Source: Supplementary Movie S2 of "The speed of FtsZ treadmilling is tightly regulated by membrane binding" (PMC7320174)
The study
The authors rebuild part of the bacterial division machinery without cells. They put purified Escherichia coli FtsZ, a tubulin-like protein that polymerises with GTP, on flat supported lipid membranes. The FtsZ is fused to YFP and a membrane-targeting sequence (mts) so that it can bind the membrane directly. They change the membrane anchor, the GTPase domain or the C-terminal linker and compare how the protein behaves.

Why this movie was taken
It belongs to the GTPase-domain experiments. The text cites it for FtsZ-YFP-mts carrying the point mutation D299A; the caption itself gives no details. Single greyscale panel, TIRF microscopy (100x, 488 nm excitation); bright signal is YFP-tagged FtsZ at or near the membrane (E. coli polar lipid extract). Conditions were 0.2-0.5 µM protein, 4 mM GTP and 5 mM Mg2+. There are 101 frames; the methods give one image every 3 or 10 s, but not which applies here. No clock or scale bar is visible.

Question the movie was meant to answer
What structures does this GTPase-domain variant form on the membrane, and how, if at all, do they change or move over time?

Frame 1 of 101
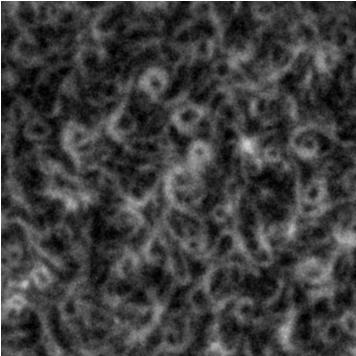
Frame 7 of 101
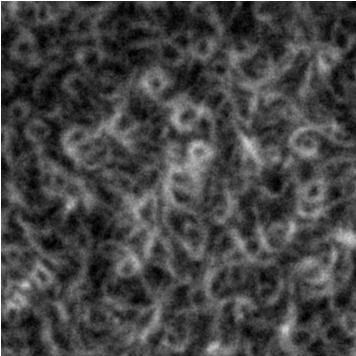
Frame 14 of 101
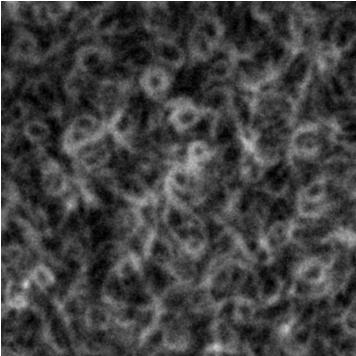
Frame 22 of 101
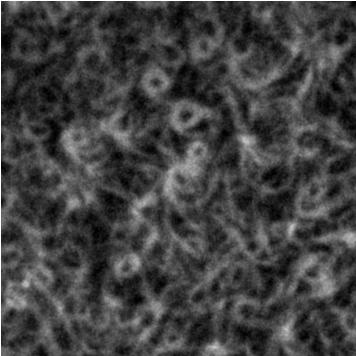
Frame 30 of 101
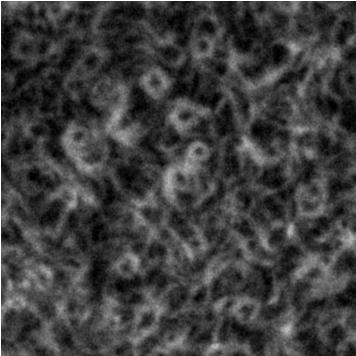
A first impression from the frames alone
A ring is lost and forms again at the same site, suggesting positional memory. Seen: the uppermost ring is crisp from frame 1 to about 36. It is distorted or smeared from about 61 to 84, with almost no readable hole near 81-83. A compact holed ring is back at the same place by about 91-101. The right-hand site behaves similarly: a ring or coil early, irregular arcs from about 18 to 50, then C-shapes and a ring from about 69 to 98. This refines the summary, which treats the uppermost ring as continuously present. Inference: a ring that templates its own renewal should lose its site once it disassembles. Re-formation in place suggests either a residual short filament too dim to see or a fixed membrane feature that favours nucleation or trapping.

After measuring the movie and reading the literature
Ring fades and sharpens without being lost
A ring of the bacterial division protein FtsZ that seemed to vanish and re-form on the same spot only lost contrast for about 20 seconds, with a faint closed rim still in place, so it gives no evidence that the membrane remembers where rings were.

The tests that would decide positional memory, a lipid channel and GTP washout on the same field, cannot be run on this movie. The test that could be run, site re-use against chance, is mixed. The named example fails on its own terms.

FtsZ on a flat membrane forms vortices whose subunits exchange within seconds while rings hold their place for minutes. The first reader proposed that the uppermost D299A ring falls apart and is rebuilt on the same spot.

The ring does become hard to read. Rim-minus-hole contrast falls from about 49-60 to 25 at frame 81, near the level at random places, and is back at 41-51 by frames 88-101. But in all 26 sampled frames the rim is brighter than the hole in every sector, the centre varies by under a pixel, and the disc stays among about the brightest fifth of the field. At the minimum the hole brightens (57 to 70) with the rim almost unchanged (94 to 92); the rim dims to 83 by frame 85, which counts somewhat against a pure hole-filling account. Crops show a faint closed ring throughout. The weak stretch lasts about 20 s at 3 s per frame. Global defocus is unlikely. What fills the hole is untested. Of the two named sites, neither disappears; the right-hand one opens into arcs and closes again within about 2 px, as described for early structures of the parent protein (PMC5979038).

Across the field, pixels that once held a ring regain one more often than chance, 0.117 against 0.017, also in S3, inconsistently in S4 and not in static D212G. Counting separate sites, the excess appears in 2 of 5 settings here, 3 of 5 in S3 and 0 of 5 in S4; under both of the longest required gaps it is absent in all three. The detector also fires on inverted images. Of 8 return sites viewed, 3 were dark gaps and only one, (89,108), looked like ring, haze, ring. A lasting pattern of bundles and pockets would give the same signal, so the test cannot show memory.

The source text and Fig 2 report speeds, diameters and kymographs, not ring loss or return; supplementary Figs S2 and S4 were available only as captions. I found no paper on site memory.

On this evidence the lead observation is a contrast fluctuation in one persistent ring, and the memory reading is not supported.

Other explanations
1. True loss and re-formation at a fixed feature or leftover seed (reader's view). For: per-pixel return is 0.117 v 0.017 with shifted history in this movie, and stays above the null under every setting. Per-site returns exceed the null's 95th percentile in 2 of 5 settings here (42/128, null 95% 0.295; 17/80, 0.192) and 3 of 5 in S3 (91/279, 25/146, 44/175). One site, (89,108), goes from a dim ring (about frame 8-11) to haze (18-72) to a ring-like shape (88-101), centres within about 4 px. Against: the named ring was not lost; per-site excess is absent in 3 of 5 settings here (8/74, 7/68, 10/69), including both with the longest required gap, in 2 of 5 in S3 and in all 5 in S4. Per-site counting ignores how well old and new rings overlap, so it is the weaker test; per-pixel counting treats linked pixels as independent, so it overstates certainty. About 0.05 for the named ring; 0.12 field-wide.
2. Whole-field defocus. Against: steady sharpness; the third and lowest central rings kept contrast near frame 81 (57 and 52). For: the middle ring was weakening in the same period. About 0.04; local height change untestable.
3. Bleaching/fading. Rim declines from about 105 to about 85-90 over the movie; this lowers contrast but cannot give the recovery after 84. Contributor only.
4. Chance loops in a mesh. Intensity-inverted frames give as many or more detections (174 v 147 above 0.6). Of 8 return sites viewed, I judged 3 to be dark gaps between bundles, 2 open/closed loops, 2 unclear and 1 ring-haze-ring. Likely behind part of the field-wide signal. A lasting ring-prone landscape (static bundles bounding pockets) would also produce it.

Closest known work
PMC5979038 (opened), same lab, parent FtsZ-YFP-mts: growth from nucleation points; early closed structures "able to open, to fuse with adjacent filaments, or to close back"; later "locally stable" vortices; 11.5 s residence. Same: opening/closing in place, stability amid turnover. Differs: mature D299A rings here; transient hole filling and re-use of a site after loss are not described in the passages read.
PMC10709145 (passages opened): FtsZ/FtsA rings persist about 5-6 min, lifetimes measured. Same: minutes-long persistence. Differs: anchor; no site re-use in the passages read.
PMC6016244 (passages opened): dynamic ZipA-anchored swirls; nothing on return in the passages read.
PMC11473364, PMC6917738: titles/abstract openings only. A search for rings reappearing at one location gave no paper on it.
Left as new: at most the description of a transiently filled hole in one D299A ring.

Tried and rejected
First registration returned exactly zero because of fixed fine-scale pattern; repeated on band-passed frames. Focus, bleaching and duplicates checked. Shifted-history test: palindrome positive control 1.0, flipped negative control 0.04 v 0.058 null, so it detects same-site return when present. It does not separate memory from lasting landscape. S4 flips between no excess (0.018 v 0.016) and excess (0.04-0.06 v 0.02-0.03) with settings. Ring-map correlation at 100 frames is 0.355 here, 0.717 in static D212G, shifted null SD 0.018: structures stay put, which cannot be told from returning.

